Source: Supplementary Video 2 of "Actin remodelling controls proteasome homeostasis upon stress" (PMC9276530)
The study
The authors ask how budding yeast control the translation of mRNAs for proteasome assembly chaperones, such as Adc17, when the growth-regulating kinase complex TORC1 is inhibited with rapamycin. They use reporters, deletion mutants, biochemistry and imaging of single mRNA molecules.

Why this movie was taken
It is one of two example recordings following ADC17 mRNA together with Ede1, an early coat protein of clathrin-mediated endocytosis, in living cells. Ede1 is tagged with GFPEnvy (green). PP7 stem loops were inserted into the endogenous ADC17 mRNA, which is labelled by the PP7 coat protein fused to mKate2 (magenta). Live cells were attached to a concanavalin A-coated dish and imaged at 30 °C on a Zeiss Airyscan microscope. Single panel with several cells; 120 frames; the printed clock runs from 00:00 to 01:59, apparently minutes:seconds, so about 1 s per frame. Scale bar 3 µm. The caption does not say whether these cells received rapamycin.

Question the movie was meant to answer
Where are the ADC17 mRNA particles relative to Ede1, and how do the positions of the two signals change over time?

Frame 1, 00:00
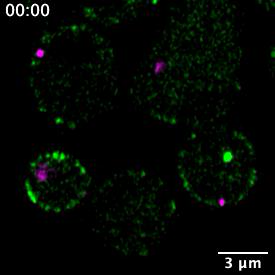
These budding yeast cells have ADC17 mRNA particles near the cortex and deeper in the cytoplasm, alongside an endocytic machinery built at the plasma membrane. Ede1 is among the first proteins to arrive at a clathrin-mediated endocytic site; in other work it gathers adaptors and clathrin, then leaves before actin drives the membrane inward. Most Ede1 here lies in patches around the cell edge, as expected for such sites, and the small cell at lower left carries especially dense patches and one elongated cluster. ADC17 encodes a chaperone that helps assemble the proteasome, so where its mRNA sits could affect when it is translated, particularly once TORC1 is inhibited; whether these cells received rapamycin is not stated.

Two compact mRNA particles sit at the cortex, in the upper-left and lower-right cells, beside or between Ede1 patches rather than clearly on top of them. In the other two labelled cells the signal is broader and more internal, probably because the mRNA is moving during acquisition or lies partly out of focus. The lower-right cell also has a large Ede1 body away from its outline, possibly a cytoplasmic condensate or a patch on the cell's upper or lower surface. One frame shows proximity; only persistence or shared movement would suggest tethering.

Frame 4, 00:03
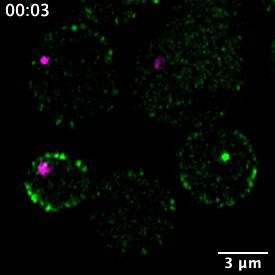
Over these three seconds the ADC17 mRNAs move while most Ede1 patches hold their places, so the mRNAs are not rigidly fixed to the endocytic sites. In the upper-left cell the particle shifts about 0.5 µm in small successive steps, along the cortex and slightly inward, while neighbouring Ede1 patches stay put. Slow diffusion or cytoskeletal transport could both produce so short a path.

The cortical particle in the lower-right cell disappears within a second, leaving at most a faint trace near its old position. The upper-right signal also vanishes, then returns by 00:03, so movement through the thin focal plane is more likely than mRNA decay. The diffuse mRNA of the lower-left cell becomes more concentrated and drifts toward the Ede1-rich upper cortex.

The lower-right cell's large Ede1 body only jiggles and carries no detectable ADC17 mRNA. A second dense Ede1 body shows inside the lower-middle cell at 00:01 and is gone a second later, so it probably crosses the focal plane. Any cortical association here looks brief or loose, though a few seconds cannot exclude repeated contacts.

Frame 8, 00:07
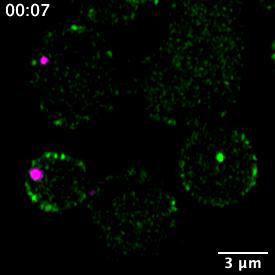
The lower-left cell's ADC17 mRNA has now reached the membrane region. Its signal spreads at 00:04, tightens beneath the cortex by 00:05, slides along it by 00:06 and then holds, about 0.6 µm from where it began. It settles in a gap between Ede1 patches rather than on one, so the frames support cortical proximity but not binding to Ede1. The spread-then-compact change probably reflects a moving particle slowing or coming into focus. Its large size could mean several mRNAs together, though a bright display also enlarges it.

The upper-left particle, which was drifting earlier, now barely moves and stays roughly 0.6 µm inward of a small Ede1 patch. This pause fits transient anchoring, perhaps to the cortical cytoskeleton, or simply confined diffusion.

In the lower-right cell, mRNA reappears near the lower cortex at 00:04 and fades by 00:07. The upper-right signal peaks at 00:04, then disappears, again favouring movement through focus over decay. The large Ede1 body wanders about 0.3 µm without detectable mRNA.

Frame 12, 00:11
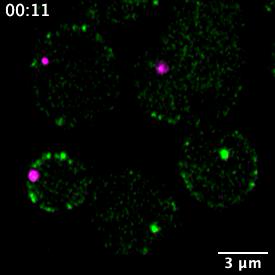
The lower-left cell keeps its ADC17 mRNA within a small cortical region, but the mRNA is not fixed there. From 00:07 to 00:09 it travels about 0.5 µm beneath the cortex toward a lower Ede1 patch, then reverses and by 00:11 is back near its start, in the gap between patches. So the earlier "hold" was only a pause. Movement out and back suggests a flexible tether or confined diffusion rather than steady directional transport, and coming close to Ede1 did not capture it.

The upper-left particle stays within about 0.2 µm, making it the most persistently confined. The upper-right mRNA goes from a faint trace at 00:10 to a bright spot about 0.8 µm away at 00:11, consistent with a mobile particle entering focus. A small mRNA spot also sharpens at 00:09 where the lower-left and lower-middle cells meet, then fades; which cell holds it is unclear.

The lower-middle cell's dense Ede1 body reappears within one second at 00:11, away from where it showed at 00:01. Endocytic sites usually accumulate Ede1 over many seconds, so a pre-existing cluster probably moved into view. Neither it nor the lower-right cell's body carries detectable mRNA.

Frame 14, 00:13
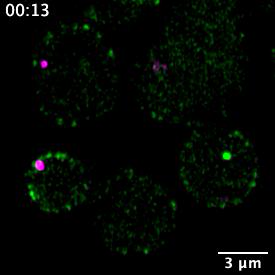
The lower-left cell's ADC17 mRNA jumps about 0.7 µm along the cortex between 00:11 and 00:12, then stays nearly still through 00:13. It leaves its gap and stops against the upper arc of Ede1 patches, with some Ede1 visible at its outer edge. This is its closest approach to that arc so far, but one second of contact cannot separate capture from a chance pause. The fast step, then the stop, suits a particle exploring the cortex with brief holds; a short cytoskeleton-driven run is also possible.

The upper-left mRNA still shifts only about 0.2 µm and remains roughly 0.6 µm inside its small Ede1 patch, extending its confinement. The upper-right mRNA fades into a faint, broken signal by 00:13, and a weak trace returns near the lower-right cell's lower cortex, probably from movement through focus.

The lower-middle cell's dense Ede1 body is gone by 00:12. Loss within a second supports a mobile cluster leaving focus, rather than endocytic coat disassembly.

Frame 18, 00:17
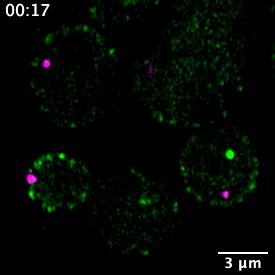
The lower-left cell's ADC17 mRNA leaves the upper Ede1 arc, so that contact was a brief pause rather than stable capture. It creeps away by 00:14, covers about 0.7 µm along the cortex by 00:15, then stays within about 0.2 µm, between the arc and the lower Ede1 patch. These repeated steps and holds beneath the membrane suggest loose cortical retention, though confined diffusion remains possible. A weaker mRNA spot sharpens near the opposite cortex at 00:15, while the bright one is still in view, and is gone a second later, so this cell holds at least two particles.

In the lower-right cell, mRNA becomes compact and bright by 00:17 just inside the lower Ede1 patches, probably entering focus. The upper-left particle remains confined.

The lower-middle cell's Ede1 body returns at 00:14, lies about 1.2 µm away at 00:15, vanishes at 00:16 and shows again, dimmer and about 1.3 µm off, at 00:17. If it is one body, it is far too mobile for a membrane-anchored endocytic site, which favours a loose internal cluster. It still carries no detectable mRNA.

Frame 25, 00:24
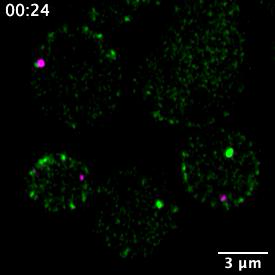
The upper-left cell's ADC17 mRNA, the most confined particle so far, now makes its closest approach to Ede1. It wanders about 0.4 µm along the cortex by 00:19, then drifts back and outward until, by 00:24, it abuts the small patch it had stayed about 0.6 µm inside. The slow, looping path suits a loosely held particle exploring the cortex; whether this contact outlasts the lower-left cell's brief one will help separate capture from chance.

The lower-right mRNA dims to almost nothing by 00:22, then recovers by 00:24 within about 0.3 µm of its earlier position, just inside the lower Ede1 patches. Repeated return there suggests confinement with movement through focus. The lower-left cell's bright particle largely fades at 00:18, reappears weakly near the upper arc by 00:20, then is lost. A compact spot near the opposite cortex at 00:24 again suggests a second particle.

The lower-middle Ede1 body is about 1.8 µm away between 00:20 and 00:22, strengthening the free-cluster reading; neither large Ede1 body carries detectable mRNA.

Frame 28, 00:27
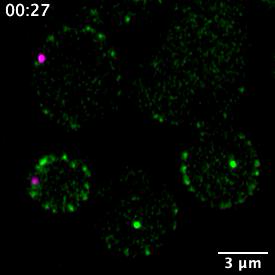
The upper-left cell's ADC17 mRNA stays beside its small Ede1 patch for about two seconds, then slips roughly 0.3 µm along the cortex by 00:27 while the patch stays put. They remain neighbours but no longer abut, so this contact also looks brief or loosely tethered, and attachment to something else in the cortex would fit as well.

In the lower-left cell, the mRNA near the far cortex fades by 00:25, and at 00:27 a bright particle reappears in the familiar gap between the upper Ede1 arc and the lower patch. A faint trace near that gap at 00:24, about 3 µm from the other spot, supports two particles. Return to this gap suggests a favoured cortical region, though chance is possible. The lower-right mRNA is lost by 00:25 and has not returned.

The lower-middle Ede1 body vanishes, then reappears almost 3 µm away. The lower-right body drifts about 0.7 µm, so it too is probably a mobile cluster rather than an endocytic site. Neither carries detectable mRNA.

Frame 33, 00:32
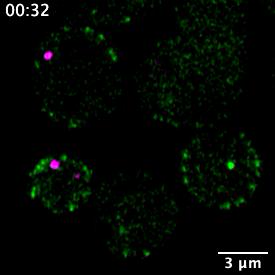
The lower-left cell's ADC17 mRNA now makes its longest contact with Ede1 so far, then leaves it. The particle moves about 0.7 µm out of its gap by 00:28 and sits at the lower end of the upper Ede1 arc, their signals partly overlapping, until 00:31. By 00:32 it has shifted about 1.1 µm along the arc to just inside the cortex, while the arc itself stays put. Several seconds of near-stillness followed by a sudden step fit reversible cortical holding, with release into diffusion or a brief cytoskeletal run; overlap at this resolution does not prove binding to Ede1.

A weaker mRNA spot appears near the opposite cortex from 00:29, alongside the bright one, so this cell does hold at least two particles.

The upper-left mRNA barely moves until 00:31, then steps roughly 0.3 µm inward, away from its Ede1 neighbour. The lower-middle Ede1 body again comes and goes, the lower-right one only jiggles, and neither carries detectable mRNA.

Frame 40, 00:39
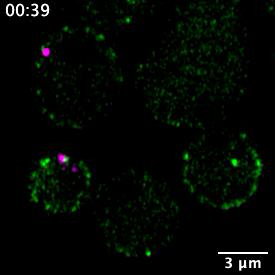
The lower-left cell's ADC17 mRNA now makes its closest and longest contact with Ede1, at a small cortical patch next to the upper arc. Its signal is faint about 0.4 µm from that patch at 00:33, then bright and overlapping it at 00:34. The two stay within about 0.25 µm of each other in every second to 00:39. The patch stays put while the mRNA moves from one side of it to the other, over roughly 0.4 µm. That suits retention near an endocytic site by a flexible link, though confined diffusion in a shared cortical zone could do the same. It strengthens the case for reversible association without proving binding to Ede1.

The weaker mRNA particle persists on the opposite side of this cell without comparable overlap. The upper-left particle stays within about 0.3 µm and by 00:39 has a little Ede1 at its outer edge. The lower-middle Ede1 body reappears at 00:33, dims while still moving from 00:35 and is lost after 00:37; like the lower-right one, it carries no detectable mRNA.

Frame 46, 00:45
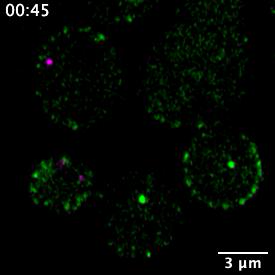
The lower-left cell's ADC17 mRNA stays with the same small Ede1 patch throughout, so an association first clearly seen at 00:34 has now lasted about 11 seconds. The mRNA is not locked in place: it abuts the patch at 00:41, lies about 0.6 µm away at 00:42, overlaps it again at 00:44 and lies faintly just inside it at 00:45, while the patch holds still. Leaving and returning repeatedly favours a flexible or reversible tether, though cortical confinement without Ede1 binding remains possible. The dimming at 00:40 and 00:45 probably reflects focus.

This cell's weaker mRNA moves about 0.6 µm toward the far cortex by 00:41, then flickers there without overlapping Ede1, so prolonged contact is not shared by every particle.

The upper-left mRNA drifts steadily about 0.6 µm along and inward from the cortex, losing its Ede1 contact, and from 00:42 falls to roughly two-thirds of its earlier signal. It may be sliding partly out of focus, or the particle may be losing some of its mRNAs. The lower-middle Ede1 body appears at 00:42 and again at 00:45, about 1.1 µm apart, still without detectable mRNA.

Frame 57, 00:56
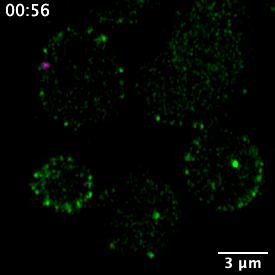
The lower-left cell's ADC17 mRNA keeps its association with the small Ede1 patch until 00:49, about 15 seconds after it was first clear, then vanishes within a second. It is bright beside the patch at 00:47 and still about 0.3 µm from its centre at 00:49. The patch remains at 00:50 without mRNA, so Ede1 coat disassembly did not cause the loss; by 00:53 the patch has sunk into the background, through coat turnover or focus. The second particle swings about 0.7 µm inward by 00:48 and back, disappears in the same second, and shows faintly near the far cortex from 00:51 to 00:53. The cell's Ede1 outline does not change at 00:50, so nothing points to the whole cell shifting; detachment or separate movements out of focus could both explain the loss.

The upper-left mRNA holds still until 00:50, then moves about 0.4 µm outward to meet a small Ede1 patch by 00:56, again favouring loose cortical retention. Its signal is now about a third of its starting level. The lower-left mRNA was still bright at 00:47, so uniform bleaching is an unlikely cause. The lower-middle Ede1 body reappears 2–3 µm away twice, still without detectable mRNA.

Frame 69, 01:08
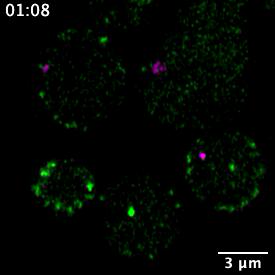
The lower-left cell's ADC17 mRNA returns to the stretch of cortex it left at 00:49, although the Ede1 patch there has largely faded. It appears bright at 01:01, about 0.8 µm from the patch's old position, is within about 0.4 µm of it from 01:02 to 01:07, and is lost by 01:08. Return without a strong coat favours a preferred cortical zone over binding to Ede1 alone.

In the lower-right cell, faint mRNA touches the inner edge of a steady cortical patch at 01:04, on the other side of the cell from the earlier sightings. It then sharpens and lies about 0.8 µm inside the patch by 01:08. The Ede1 stays behind, so the coat does not carry the mRNA; detachment, or a chance pass through the cortical zone, fits best.

The upper-left particle keeps within about 0.3 µm of its site, with a small Ede1 patch beside it in most views from 00:58. The upper-right mRNA, unseen since 00:18, is back from 00:58 within about 0.3 µm of its old place; that broad, lumpy signal looks confined too, perhaps several mRNAs.

The lower-middle Ede1 body is bright at 00:57, returns at 01:01 and keeps wandering, still without detectable mRNA.

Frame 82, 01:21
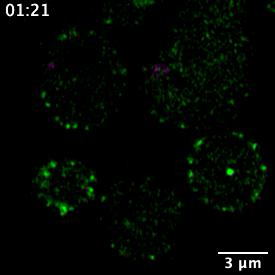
The upper-left cell's ADC17 mRNA stays in place after losing its Ede1 neighbour. The small patch that has flanked it since 00:58 is clear at 01:12 and gone by 01:15, yet the mRNA is still within about 0.3 µm of the same site at 01:21. Coat loss therefore did not release it.

The lower-right cell's ADC17 mRNA explores the cortical zone without settling. By 01:10 it has returned about 0.6 µm outward to touch a cortical Ede1 patch. It then moves about 0.8 µm along the cortex by 01:12 and a similar distance back by 01:14, now inside the patches. This reversal without Ede1 following favours confined diffusion or a loose tether over one-way transport. The mRNA is gone at 01:15 while nearby Ede1 persists; movement out of focus probably explains the loss.

In the lower-left cell, faint mRNA lies beside Ede1 at the far cortex at 01:14 and in later views to 01:21, suggesting that prolonged proximity is not unique to one particle.

The lower-middle Ede1 body travels nearly 2 µm by 01:10 and about 1.5 µm in each of the next two seconds. The lower-right body stays within about 0.4 µm but drops out of view at 01:18, probably through focus.

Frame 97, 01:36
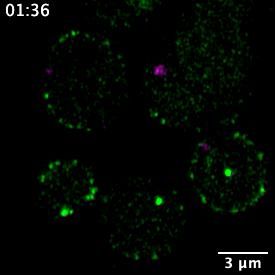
The lower-left cell builds a dense Ede1 patch at its lower cortex, whose signal roughly doubles between 01:21 and 01:36 while the cell's total Ede1 does not rise. Local recruitment into an endocytic coat fits; in other work Ede1 typically persists at a site for 1–2 minutes (PMC9064294). No ADC17 mRNA joins this patch. Instead, mRNA touches two Ede1 patches at the far cortex at 01:24, lies about 0.5 µm inward of them by 01:28, drops from view, returns inside them at 01:33 and overlaps one at 01:35. The patches stay while the mRNA comes and goes.

The upper-left cell's mRNA, though missing at 01:24, recurs within about 0.4 µm of its site through 01:36, when the nearest clear patch is over 1 µm away. Local retention therefore does not require a neighbouring patch; another cortical anchor or slow confined diffusion could hold it. The lower-right mRNA reappears at 01:35 beside faint cortical Ede1.

The upper-right mRNA disappears, then returns bright but still broad in nearly the same place by 01:34, so its dimming was not mainly bleaching.

The lower-middle Ede1 body comes and goes, shifting about 1.4 µm between 01:31 and 01:36, still without detectable mRNA.

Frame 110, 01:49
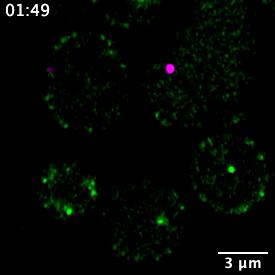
The lower-left cell's ADC17 mRNA revisits the far-cortex Ede1 site it touched at 01:35. Overlap shows at 01:39 and again at 01:43–01:44, while the Ede1 patch remains throughout. Brief, repeated overlap at one place again suits reversible association or a favoured cortical zone.

The upper-right cell's mRNA stays within about 0.6 µm of where it was while lying more than 2 µm from any clear Ede1 patch. It vanishes at 01:40, is lost or faint from 01:46 to 01:48 and is bright and compact by 01:49. With the upper-left particle, which also recurs within about 0.3 µm and over 1 µm from the nearest distinct patch, this strengthens the case that retention does not require a neighbouring coat. Slow diffusion of a large mRNA assembly, or another anchor, could account for it.

The lower-right cell's mRNA sharpens at 01:38, about 0.4 µm further in, swings back to the cortical Ede1 at 01:39 and is about 0.6 µm inward again at 01:40, then is lost. A faint trace at 01:47 lies over 1 µm away and may be another particle.

That cell's Ede1 body disappears at 01:42 and is back a second later almost in place, probably through focus. The lower-middle body keeps roaming, moving about 1.4 µm by 01:38. Neither carries detectable mRNA.

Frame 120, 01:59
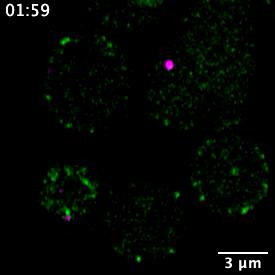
The ADC17 mRNAs end the movie as they behaved through most of it, staying local while contact with Ede1 comes and goes. In the lower-left cell, mRNA overlaps the far-cortex Ede1 patch again at 01:53, then becomes clear at 01:59 against the outer edge of the dense lower patch that built up earlier and has now dimmed to little more than half its peak. The mRNA therefore seems to meet, or come into focus beside, an existing coat, and the movie stops before retention can be judged. A fainter spot lies nearer the cell centre.

The upper-left mRNA recurs within about 0.3 µm of its cortical site, about 0.5 µm from a small Ede1 patch that appears by 01:54, and is barely detectable at 01:59. The upper-right one swings about 0.8 µm between 01:54 and 01:57 but ends only about 0.3 µm from where it began, still far from obvious Ede1. The lower-middle Ede1 body keeps roaming without detectable mRNA until it is lost after 01:57.

Over two minutes, one particle's roughly 15 s association supports reversible contact with Ede1 sites. Persistence elsewhere, including after local Ede1 faded, argues that Ede1 is not the only thing keeping ADC17 mRNA local; other anchors or slow diffusion probably contribute.

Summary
In these yeast cells, Ede1 marks early endocytic coats at the plasma membrane, while ADC17 mRNA moves as separate particles in the cytoplasm and beneath the cortex. At 00:00 two compact mRNA particles lie beside or between Ede1 patches. The mRNAs then alternate small steps, pauses and returns while most patches hold still. In the lower-left cell, mRNA reaches the upper Ede1 arc at 00:12–00:13, leaves, returns at 00:28–00:31, and then stays in repeated contact with one small patch from about 00:34 to 00:49. It vanishes by 00:50 while the patch remains, so coat loss did not end the contact. From 01:01 to 01:07 mRNA returns to that stretch of cortex, where Ede1 has largely faded. The lower-right mRNA swings to and from cortical patches between 01:04 and 01:14. The upper-left mRNA stays local after its Ede1 neighbour is lost by 01:15. A dense Ede1 patch builds at the lower-left cell's lower cortex from about 01:20, and mRNA touches it at 01:59. Loose, reversible cortical retention fits best, though confined diffusion remains possible. Abrupt fading and return probably reflect movement through the thin focal plane.

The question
The movie answers this partly. ADC17 mRNAs often lie near cortical Ede1, but most contacts last only seconds. The clearest is the lower-left cell's, about 15 s from 00:34 to 00:49, during which the mRNA moved up to 0.6 µm away and came back to a stationary patch. Brief overlaps recur at one far-cortex patch in that cell at 01:35, 01:39, 01:43–01:44 and 01:53. Because the lower-left cortex is so rich in Ede1, nearness alone says little: moving the mRNA to other positions around the cell, at the same depth, gives about as much neighbouring Ede1 as observed, except during 00:28–00:31, 00:34–00:49 and the late far-cortex sightings, when the observed overlap is higher. The upper-right mRNA, over 2 µm from any clear patch at 01:49 and 01:59, shows that proximity is not universal. Later work from this group reports that stress-induced recruitment of ADC17 mRNA to cortical actin patches needs the Ede1 region that drives phase separation, and calls the Ede1–mRNA interaction highly dynamic (PMC10792233); the brief contacts here are compatible with that. Binding and any rapamycin effect cannot be resolved from one focal plane without a control.

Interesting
Large Ede1 bodies lie away from the cell edge in two cells, and neither carries detectable mRNA. They look similar in size (about 0.5 µm), yet the lower-middle one moves a median of 0.7 µm and up to 1.6 µm per second, against 0.14 µm for the lower-right one. In other work Ede1 condensates form when Ede1 is overexpressed or adaptors are missing, and were not seen in wild-type cells (PMC9064294); Ede1 also acts as a receptor for autophagy of such deposits (PMC11821514). The slow body may be a cytoplasmic condensate. The fast one moves so freely that it might be loose inside the vacuole, delivered by autophagy. Against this, autophagic bodies in wild-type cells normally break down almost at once (PMC9700044). I am confident that the mobile one is not a fixed endocytic site, but not of its compartment. A vacuole membrane marker, FRAP, and mutants lacking autophagy would test this.

The upper-left and upper-right mRNAs stay local without a neighbouring patch, suggesting another anchor or slow diffusion of a large assembly. Actin cables are one candidate, since ADC17 mRNA is highly associated with them in cells whose Ede1 lacks its phase-separating region (PMC10792233), but actin is not labelled here. I am moderately confident of the retention, but not of its cause. Fast 3D tracking in ede1Δ or latrunculin-treated cells, with a non-cortical control mRNA, would separate these.

mRNA signals vary from single compact spots to a broad, lumpy one (upper right, 01:08), and the upper-left particle falls to about a third of its signal between 00:42 and 00:50. Several mRNAs clustering, then partly dispersing, could explain both. Confidence is low, because motion, focus, bleaching and coat-protein aggregation could mimic this. Single-molecule FISH against ADC17 itself, with calibrated spot brightness and a strain lacking PP7 loops, would test it.

